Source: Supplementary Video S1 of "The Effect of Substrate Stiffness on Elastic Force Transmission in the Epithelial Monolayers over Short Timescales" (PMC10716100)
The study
The authors grow MDCK II (dog kidney) epithelial monolayers on collagen-I-coated polyacrylamide gels of four stiffnesses (1.1, 4.5, 11 and 35 kPa), mechanically move a single cell, record the cells and gel, and build a computational model of the system.

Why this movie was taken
It shows the micromanipulation experiment itself. A blunt glass micropipette is lowered onto one cell and moved 30 µm parallel to the surface in 1 s. Green is mEmerald-Occludin, a tight junction marker outlining cells; magenta is 0.2 µm fluorescent beads embedded in the gel. Both channels were captured simultaneously on an upright widefield microscope (40x) at 13.4 frames/s. The pipette and its shadow affect part of the image. The file opens with a title card; a clock in seconds is printed. Scale bar 20 µm. It is unsure which gel stiffness is shown when, or whether several are shown in turn.

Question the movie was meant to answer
How do the cells and the underlying gel respond when one cell is moved sideways by the pipette?

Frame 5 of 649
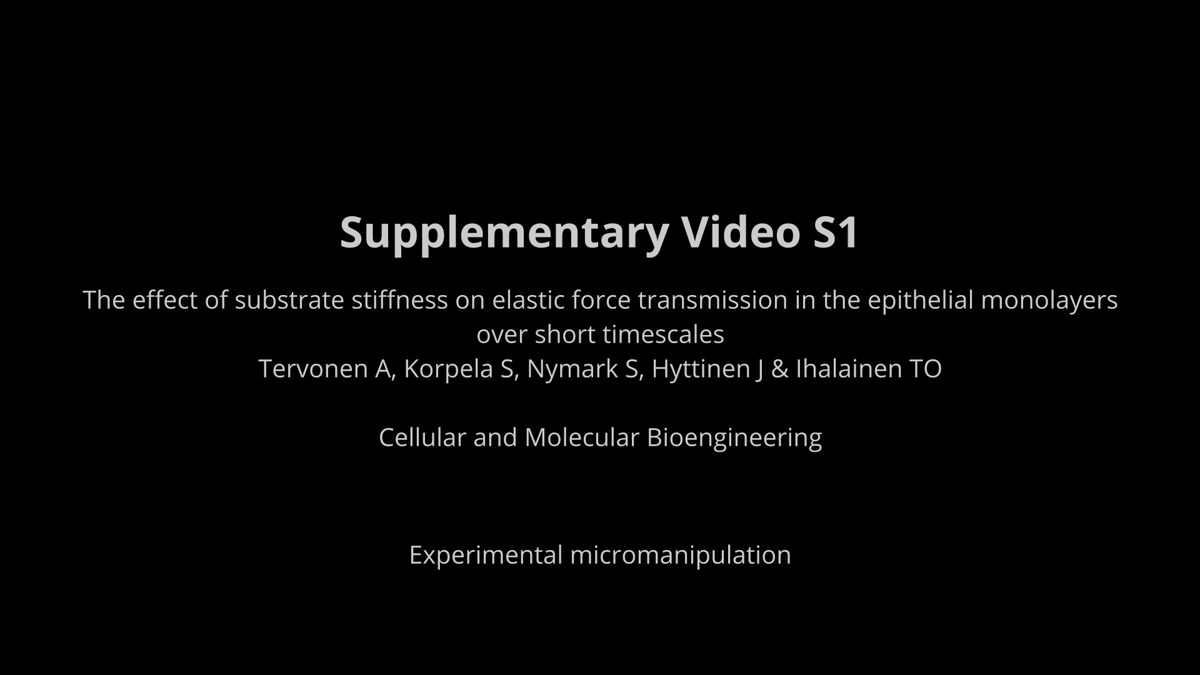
The system is a sheet of MDCK II kidney epithelial cells attached to a soft, collagen-coated gel. In such epithelia, each cell is joined to its neighbours near its apex by tight junctions, where occludin and claudins connect through ZO proteins to cortical actin, and by E-cadherin adherens junctions and desmosomes, which carry most of the mechanical load. At its base, integrins grip the collagen and couple the actomyosin cytoskeleton to the gel. A sideways pull on one cell can therefore travel along two routes: laterally through junctions and cortices, or downward through adhesions into the substrate.

The experiment probes how force divides between these routes when a pipette moves one cell 30 µm in 1 s. That is too fast for much junction remodelling or migration, so the response should be mostly passive, elastic or viscoelastic, though quick calcium or myosin responses could begin soon after. mEmerald-occludin will report how cell outlines move and deform, and the embedded beads will report gel strain. A stiffer gel should probably resist the basal pull more and confine the displacement.

The state of the monolayer is still unknown: this frame is only the title card, with no cells, beads or pipette visible yet.

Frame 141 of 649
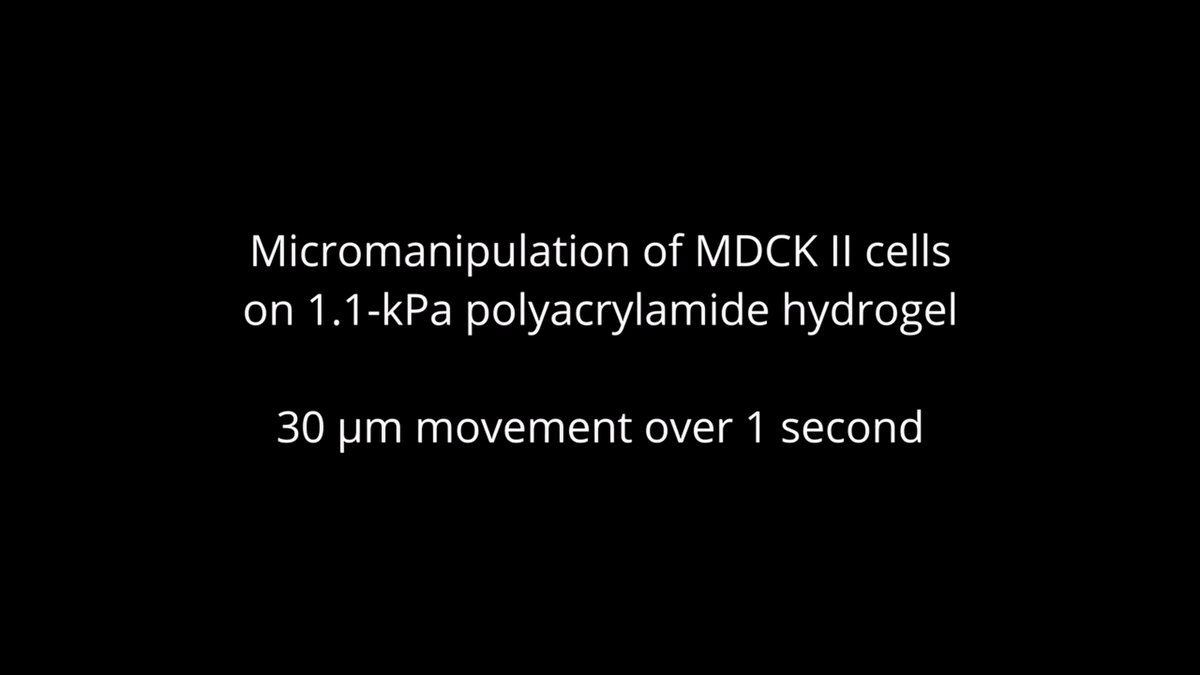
The MDCK II monolayer to be shown first sits on the softest gel of the series, 1.1 kPa, according to the new caption, which settles which stiffness comes first; no cells or beads have appeared yet, so nothing can be said about their response.

A gel this soft is probably comparable to, or more compliant than, the contractile cell cortex, so the integrin adhesions under the pulled cell should drag the gel along rather than being held in place by it. I would therefore expect the beads to move substantially with the cell, and neighbouring cells to be displaced over a long distance, because the substrate offers little resistance to the pull passing through the junctions. If instead the beads barely move while the occludin outlines shift, the cell is shearing between apex and base, or its adhesions are slipping.

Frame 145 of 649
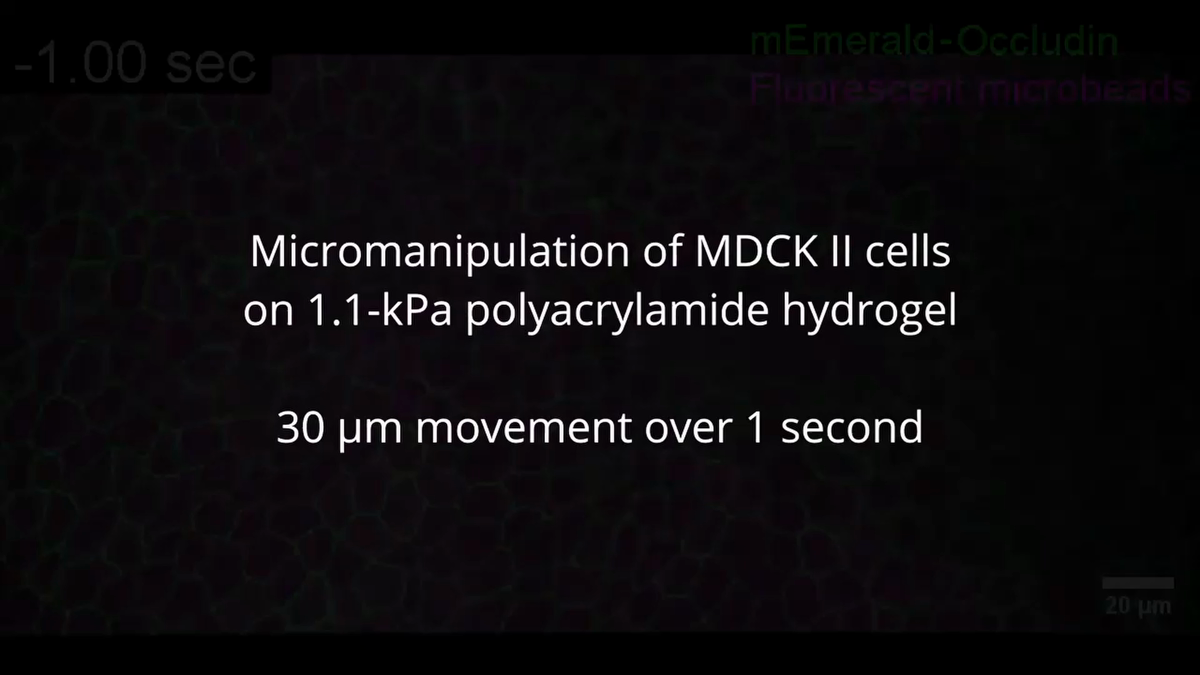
The MDCK II cells on the 1.1 kPa gel form a closed epithelial sheet before the pull: occludin outlines join into a continuous polygonal network, faintly visible as the picture fades in at −1.00 s on the printed clock. A network like this means that neighbouring cells share apical junction belts, so the lateral route for force is in place, although occludin itself reports the seal and not the load-bearing cadherin and desmosome links.

Judged against the scale bar, the cells are roughly 10–15 µm across, so the planned 30 µm movement amounts to two or more cell widths. The pulled cell cannot go that far without its neighbours and the gel yielding, or its junctions or adhesions slipping or failing.

The outlines fade out toward one side, probably because of the pipette and its shadow, so this is no evidence of missing cells or lost occludin. No mechanical response is visible yet.

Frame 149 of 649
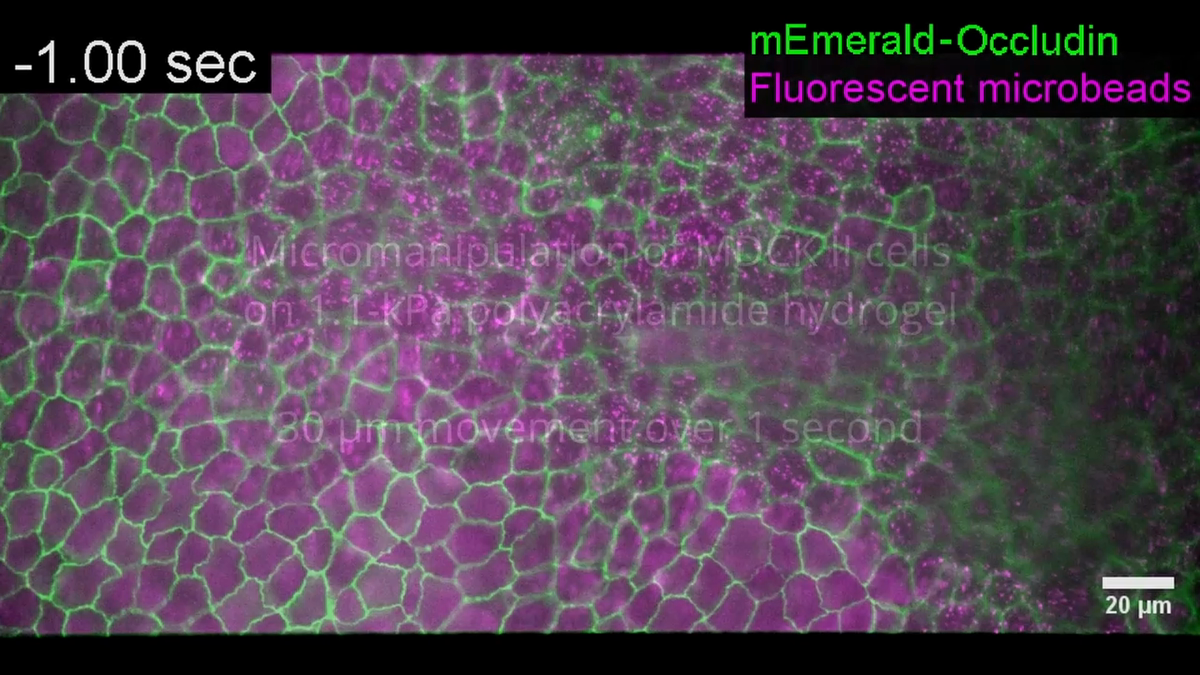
The monolayer is at rest: the clock still reads −1.00 s and the outlines keep their positions as the picture brightens, so this is the unloaded reference state. Many occludin borders wind rather than run straight between vertices, most clearly among the sharply focused cells away from the shadow. Winding is normal for MDCK tight junctions and does not simply mean slack: it reflects a balance of forces along and across the junction, and blocking myosin straightens it [PMC10202830]. So these apical junctions are probably pulled sideways by the actomyosin ring. The extra contour could still let borders straighten before they must stretch when the pull arrives.

Beads are now resolved as points mainly where occludin is blurred, so one focal plane cuts the junctions in some places and the gel in others; the gel surface is probably uneven or tilted. That refines my earlier explanation: focus, as well as the pipette's shadow, weakens the outlines. The smooth blurred patch among the cells is probably the pipette, but which cell it contacts is not yet clear.

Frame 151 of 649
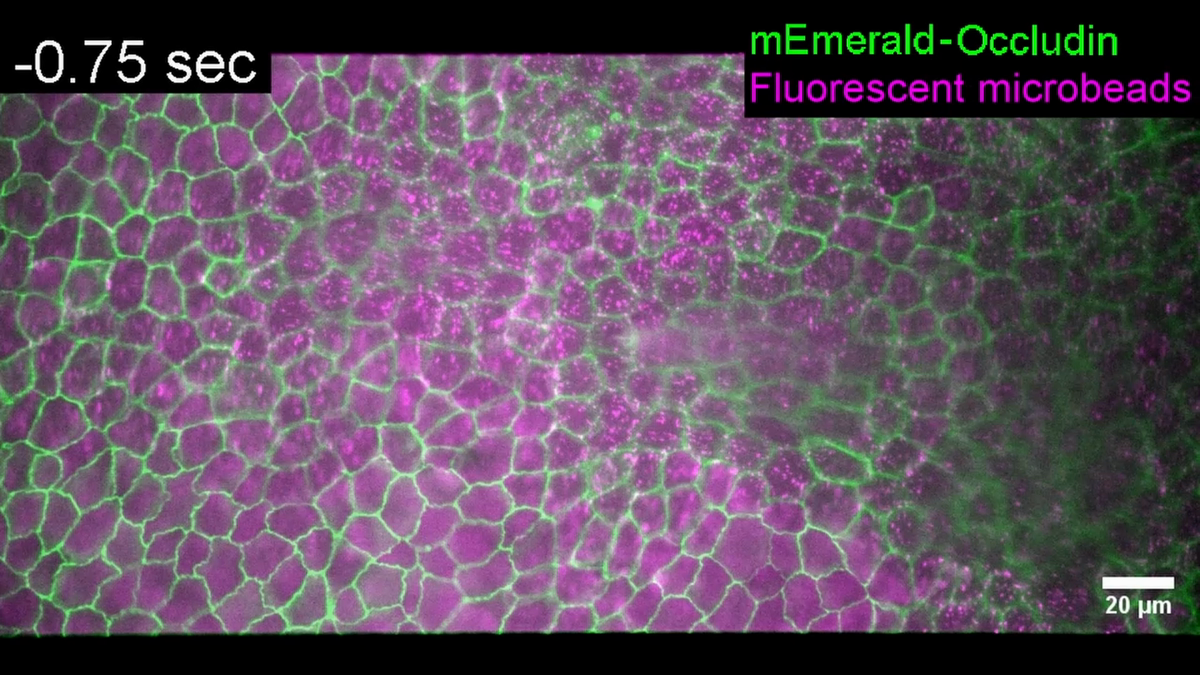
The monolayer is still at rest: the clock now runs, reaching −0.75 s, but occludin vertices and beads keep their positions. MDCK II cells rearrange junctions over minutes to hours, so displacement after the pull begins can largely be attributed to the pipette.

With the caption gone, the smooth patch looks like a shaft ending in a blunt tip near the centre of the field, so the loaded cell probably lies there. Contact itself cannot be confirmed, because glass blurs the borders beneath and beside it. No movement is visible around the tip, so any deformation from lowering it has paused or is too slow to see here.

Sharp beads near the tip argue against deep indentation, which should push the gel below focus. The gel surface is more likely raised there, or the cells are thinner, placing their junctions closer to the beads.

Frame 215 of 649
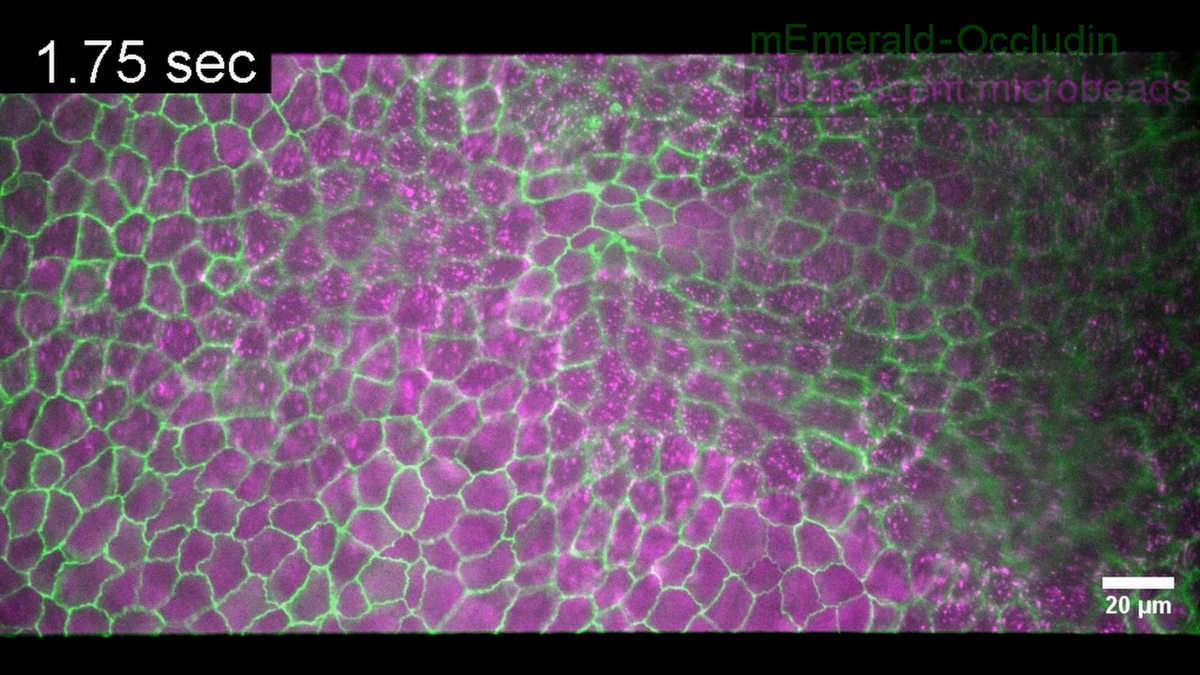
The monolayer is now strained and held. The pipette, still at −0.25 s and already moving at 0.00 s, carries the contacted tissue about 30 µm sideways, across the shaft's axis, by 1.00 s. Ahead of the tip, cells are squashed along the direction of motion. Behind it, cells lengthen toward the tip, and occludin borders converge into a bright, crumpled fan. No gap opens, although glass hides the contacted cell.

The gel goes with the cells. Borders 25–35 µm behind the starting point shift about 6–7 µm and the beads below them about 6 µm; 55–70 µm behind, both still move about 3 µm, and a bright junctional spot several cells ahead moves nearly 5 µm. So the adhesions hold and the soft gel is dragged along, spreading the strain over many cells, as I predicted. Immediately around the tip, junctions sharpen as beads blur, so the sheet has probably been pressed down or tilted there.

From 1.00 to 1.75 s the shape holds with no recoil beyond a few tenths of a micrometre: the imposed position persists, though stress could be relaxing unseen.

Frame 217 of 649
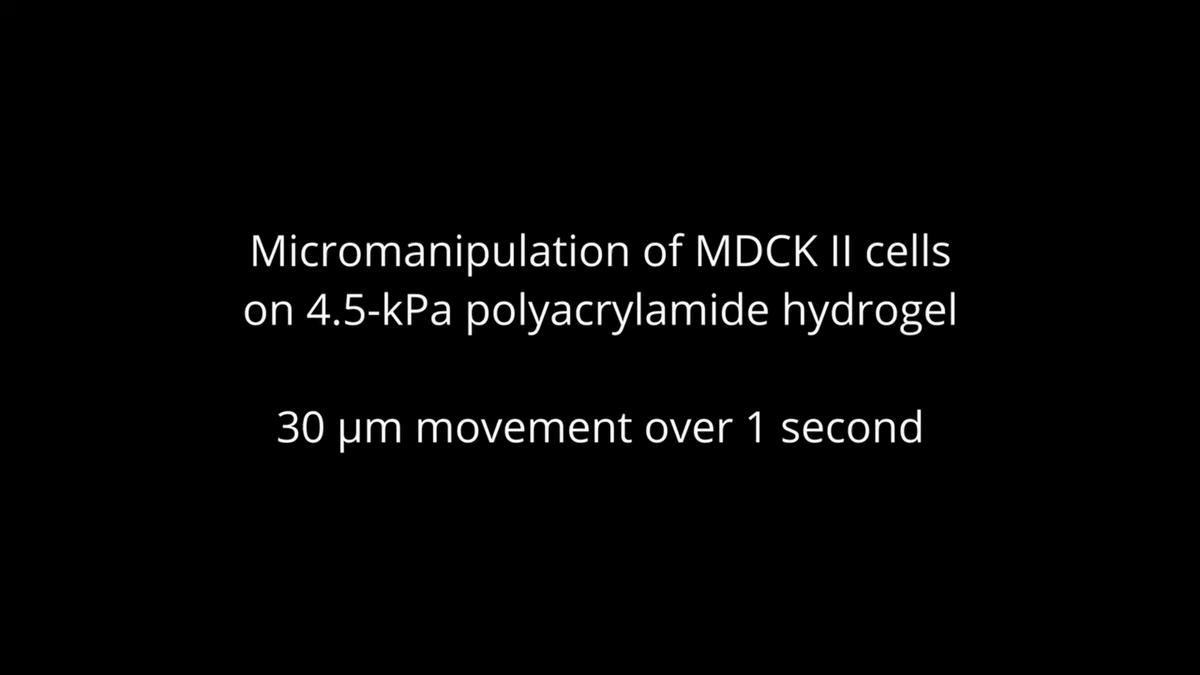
The system now changes to another MDCK II monolayer, on a gel about four times stiffer (4.5 kPa) and given the same 30 µm pull in 1 s, so the stiffnesses are shown in turn. The 1.1 kPa sheet was last seen still held in its strained shape. Its release is not shown, so we cannot tell how much of that deformation was elastic and how much would have remained.

Because the imposed movement is the same, differences should lie in how it spreads. If the integrin adhesions hold, a stiffer gel should resist basal motion more, leaving beads and neighbouring cells less displaced and strain more concentrated in the cells beside the pipette. Shear between cell apex and base should also grow. Cells grown on stiffer gels often build stronger adhesions and more contractile actomyosin, so the monolayer itself may differ too. No cells or beads are visible yet to test this.

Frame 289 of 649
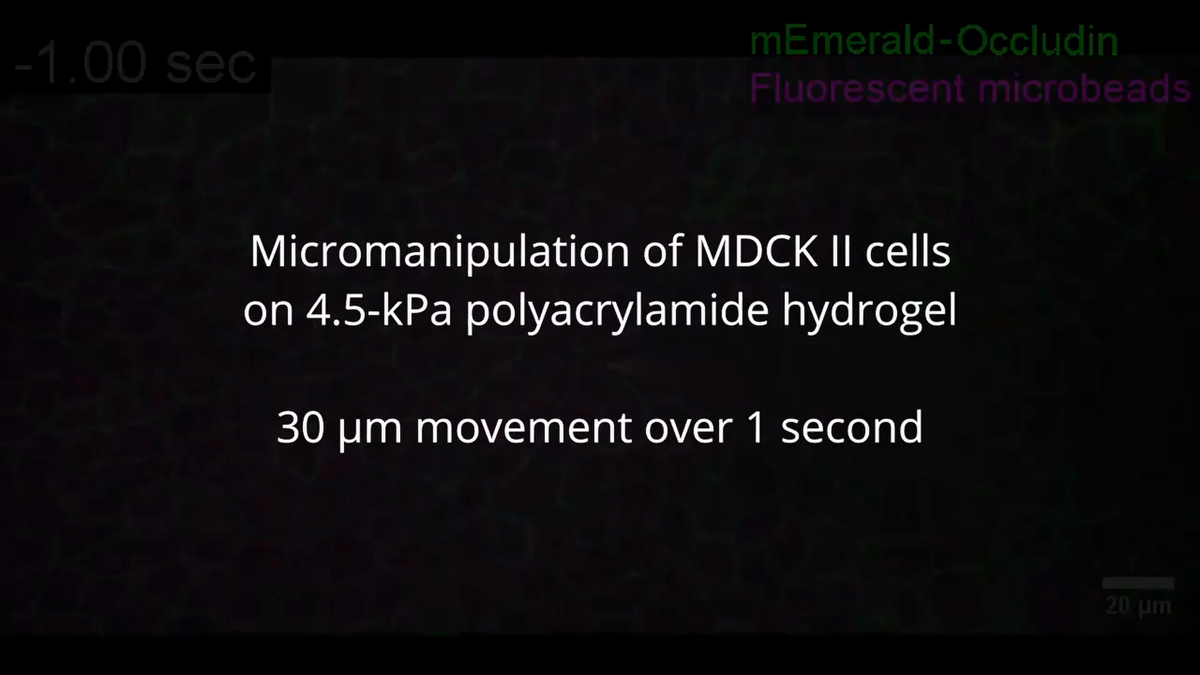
The second MDCK II monolayer, on the 4.5 kPa gel, is also a closed epithelial sheet before its pull. Faint occludin outlines join into a polygonal network as the picture fades in at −1.00 s, so this sheet too starts with continuous apical contacts through which neighbours could be pulled. Many cells are again roughly 10–15 µm across, with some apparently larger, so the same 30 µm movement again demands about two cell widths of displacement. That makes the two gels broadly comparable, although different cell packing or height could also alter how far the strain spreads.

Occludin again fades toward the side where the pipette and its shadow probably lie, which says nothing about junction loss. Beads cannot yet be resolved well enough to judge the gel, and the contacted cell cannot be identified. No mechanical response is visible, so the prediction of more confined displacement on the stiffer gel remains untested.

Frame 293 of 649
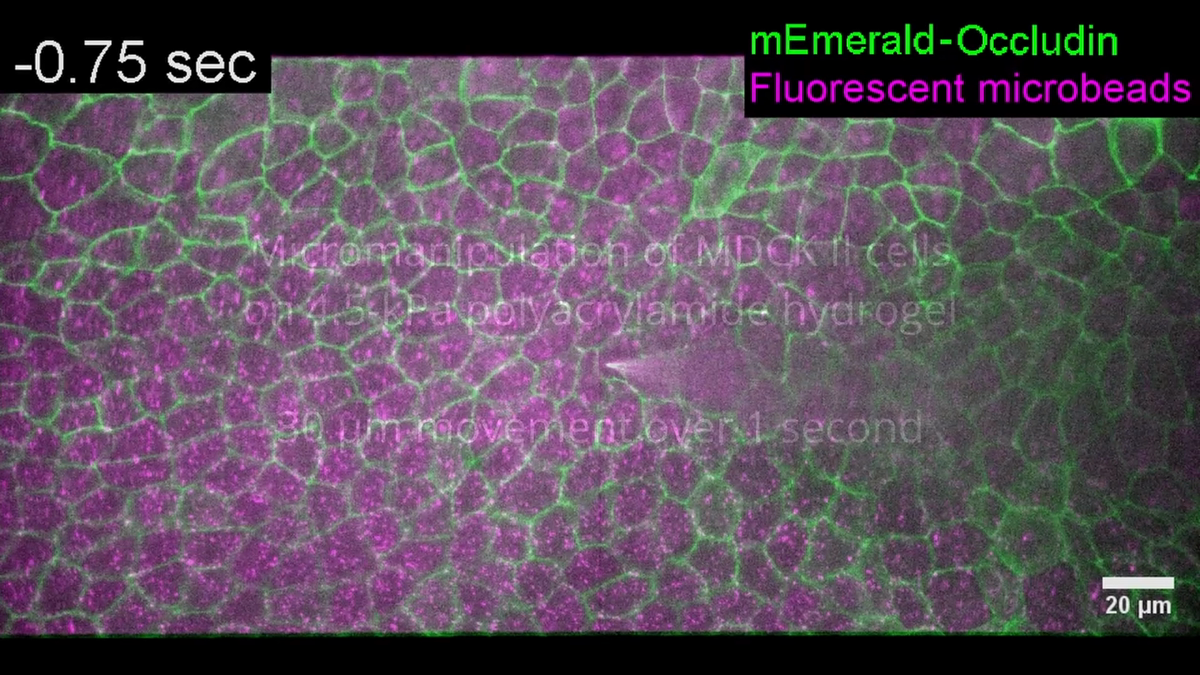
The second monolayer, on 4.5 kPa, is at rest: by −0.75 s occludin vertices near and far from the pipette hold their positions, giving the unloaded reference for this gel. The tip now ends over cells in the middle of the sheet, so the loaded cell probably lies just there, although glare and the shaft hide its outline and contact cannot be confirmed.

Many borders here appear fairly straight or gently arced, with less of the fine winding I described on 1.1 kPa. The junctions are less sharply focused, however, and blur alone would hide fine winding, so this is no evidence of a different apical tension or less slack. Most cells measure about 12–14 µm across, much as on 1.1 kPa, with some larger, so 30 µm is a little over two cell widths and packing is comparable.

One cell shows diffuse occludin across its body, probably stronger expression or non-junctional protein. Beads are resolved beneath many cells, so gel displacement may be readable away from the shadow.

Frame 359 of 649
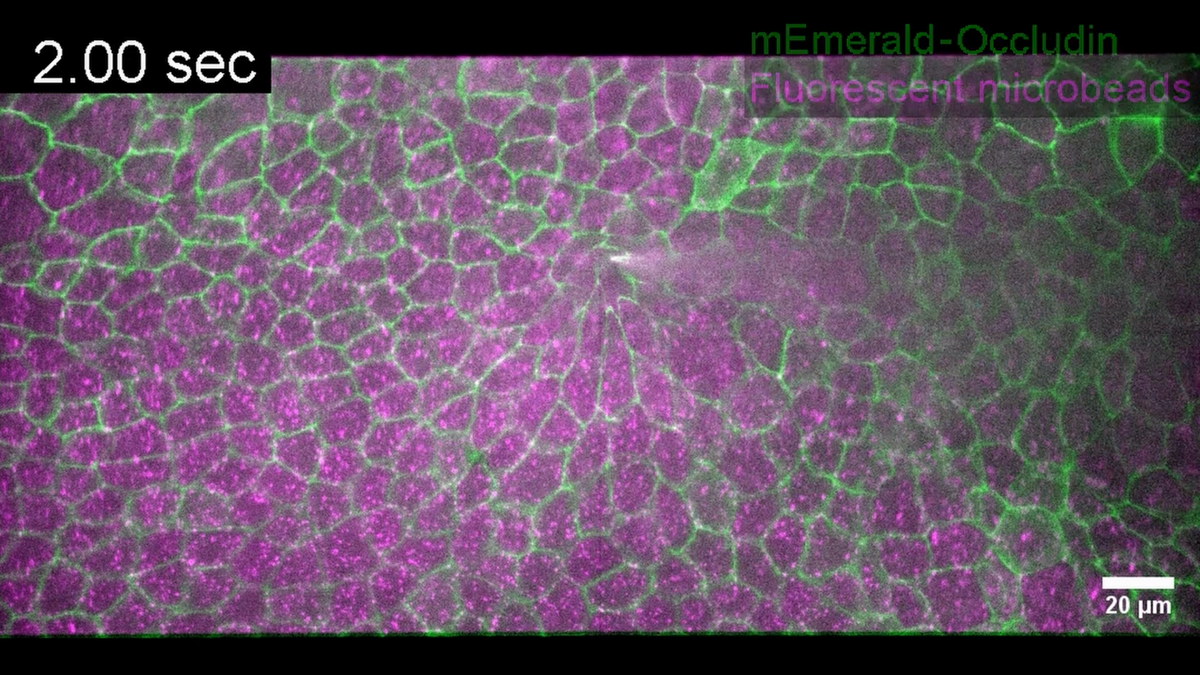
The second monolayer, on 4.5 kPa, takes the pull and is held in a strained state. The tip stays put until about 0 s, has covered half its path by 0.50 s and nearly all of its 30 µm by 1.00 s, and the tissue deforms in step. Behind it, cells are drawn into narrow wedges whose straightened occludin borders converge on the tip, with no visible tear, so junctions and adhesions probably stretch rather than fail.

The gel again follows the cells. Borders 25–35 µm behind the starting point move about 5–6 µm and the beads beneath them about 5 µm, only a little less than on 1.1 kPa. Motion fades faster to the side: level with the path and 15–25 µm away, borders shift about 4 µm, where the softer gel gave nearly 8. Well ahead, the cell with diffuse occludin moves about 1 µm. The stiffer gel thus confines the strain somewhat, but still yields under the pull.

From 1.25 to 2.00 s the fan holds with only a few tenths of a micrometre of recoil, as expected under imposed displacement. Borders appearing where the shaft had lain are uncovered, not newly enriched in occludin.

